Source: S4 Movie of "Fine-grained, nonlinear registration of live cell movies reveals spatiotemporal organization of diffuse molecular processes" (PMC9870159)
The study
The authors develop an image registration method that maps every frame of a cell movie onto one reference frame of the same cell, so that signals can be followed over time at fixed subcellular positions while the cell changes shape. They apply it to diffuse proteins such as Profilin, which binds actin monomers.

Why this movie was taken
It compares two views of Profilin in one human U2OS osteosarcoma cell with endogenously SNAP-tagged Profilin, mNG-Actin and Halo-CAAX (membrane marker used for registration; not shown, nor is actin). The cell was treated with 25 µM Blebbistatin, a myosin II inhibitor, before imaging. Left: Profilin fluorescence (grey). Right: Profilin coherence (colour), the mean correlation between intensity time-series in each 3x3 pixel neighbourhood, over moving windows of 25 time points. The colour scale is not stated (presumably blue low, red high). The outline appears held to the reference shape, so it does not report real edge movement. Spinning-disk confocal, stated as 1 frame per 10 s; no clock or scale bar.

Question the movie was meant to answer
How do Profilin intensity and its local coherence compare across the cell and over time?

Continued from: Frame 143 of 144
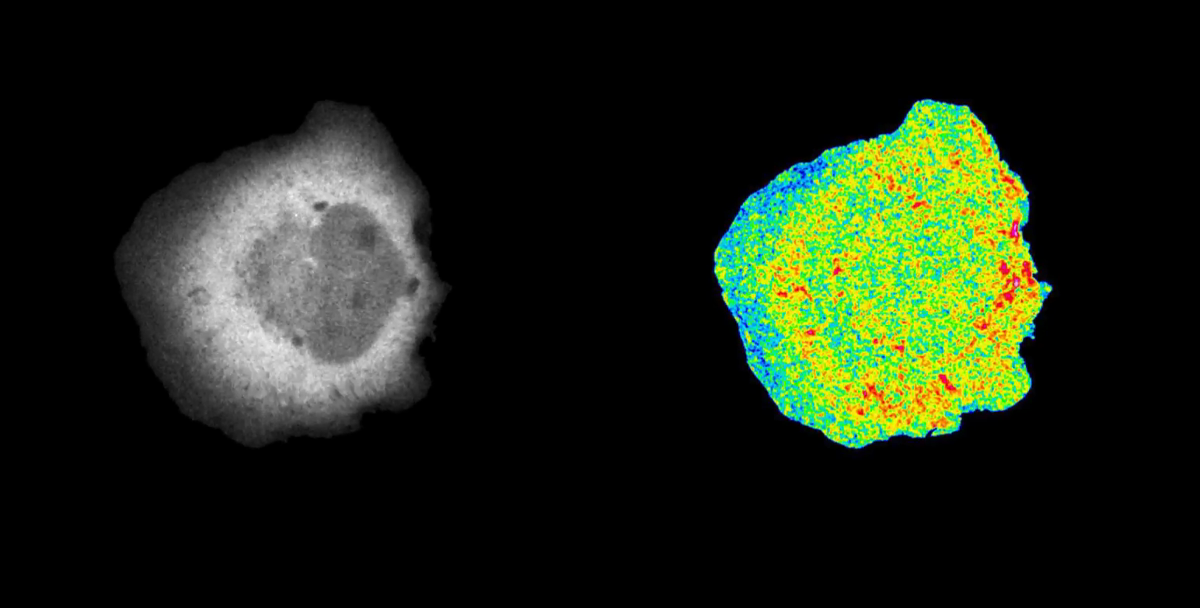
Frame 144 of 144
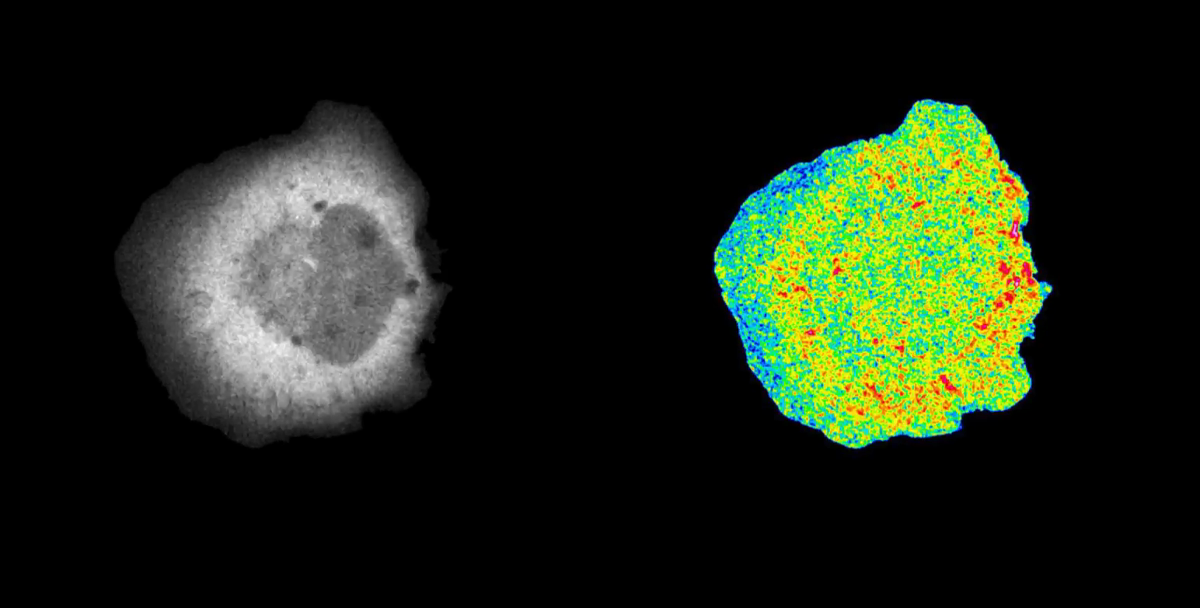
Profilin's distribution does not change visibly in this last 10 seconds: it still fills the perinuclear cytoplasm, stays low in the nucleus and is displaced by the same Profilin-poor bodies at the convex nuclear border, the lobe-side pole and the organelle border. Because diffusion refills the cytosol within seconds, this stable pattern fits continuous exchange and does not mean that Profilin is immobile.

Coherence keeps nearly all its strong sites, including those by the convex border, in the far cytoplasm and inside the margin opposite the lobe, while the mosaic between them turns grainier. These last maps can draw only on the preceding minute or so, and neighbouring maps share most of their time points, so persistence mostly reflects shared history and added grain reflects shorter windows; neither shows that the underlying movements continue or change. The faint flap of Profilin past the mapped edge has moved a little further along the convex side, with Profilin dimmer just inside it, which still cannot separate a travelling protrusion from registration error.

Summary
Profilin diffuses through the cytosol, binding actin monomers and supplying them to growing filaments. Throughout these 24 minutes (at the stated rate), it filled the perinuclear cytoplasm, stayed lower in the nucleus and organelle area, and faded toward the probably thin margin.

This broadly stable pattern hid two kinds of change despite myosin II inhibition. In the first 8 minutes or so, the margin made brief Profilin-rich bursts, 20-30% above local level: a ridge ran along the lobe's flank in the first two minutes, the lobe flared again near 4.5 min, and the far margin brightened near 7.5 min. Such bursts then became rare, apart from a spot at the lobe tip near 12-13 min and little after it. Meanwhile the interior rearranged. The nuclear indentation became shallower over about 10 min, a vesicle-like body ran outward and returned between about 8 and 13 min, and the nuclear profile widened, mostly after 13 min, as its Profilin rose from about 0.48 to 0.59 of cytoplasmic level. Organelles filled a neighbouring cytoplasmic notch from about 15 min onward. From about 19 min, Profilin-poor bodies became prominent at the nuclear and organelle borders.

Coherence followed both kinds of event. Each map behaves as a window centred on its frame, reaching about seven shown frames each way (about 2.5 min, shorter than 25 frames at the stated rate), so coherence can precede the visible event.

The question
The movie answers partly: Profilin intensity and coherence differ clearly, but the cause of coherence is not isolated. Intensity is highest around the nucleus and changes slowly, whereas most of that bright cytoplasm has intermediate coherence and the strongest sites are small and shifting. In frames 1 and 7, the dim lobe is coherent around a Profilin-rich burst, and the nuclear rim around a moving border. In frame 79, coherence marks the vesicle's route; in frames 133 and 144, it peaks near the convex nuclear border and adjacent margin. Late coherence at the lobe tip and convex margin coincides with flaps past the mapped edge, so it reflects displaced edge images, by protrusion or registration error. The far margin loses coherence while its brightness stays nearly constant, because its shared flickers shrink. In a companion movie of another cell, the R88E mutant, known for impaired actin binding, is less coherent than wild type, which suggests that actin binding contributes to coherence, though the two carry different fluorophores. Here, moving organelles explain many interior peaks; actin assembly and thickness change remain unresolved at the margin.

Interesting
1. The nucleus lost its indentation, widened by roughly 10-15% in area by 20 min and gained Profilin relative to cytoplasm. Nuclear flattening, reduced contractile load, altered export or focus drift could be responsible; because frames are mapped to one outline, a shrinking cell would also enlarge it. I am confident of the trend, not the cause. Nuclear-envelope and Golgi markers in unmapped z-stacks, with vehicle and nocodazole controls, would test this.

2. Dark bodies became prominent late beside the nucleus and organelles. They could be endosomes, vacuoles or lipid droplets, possibly reflecting stress: blebbistatin is phototoxic under blue light and poorly soluble above about 10 µM (PMC4886532). I am fairly sure they exclude Profilin, but unsure of their identity. Dextran, LysoTracker and lipid dyes would identify them; reduced light and para-nitroblebbistatin would test stress.

3. The far margin went quiet: its Profilin-rich bursts stopped and its low-coherence zone broadened, with little dimming. Ruffling may have stopped there or Profilin recruitment declined. I am confident of the trend, less of the meaning. The actin and membrane channels would show whether ruffles stopped, and an inert cytosolic fluorophore, with its own coherence map, would separate thickness and displacement from Profilin-specific recruitment.

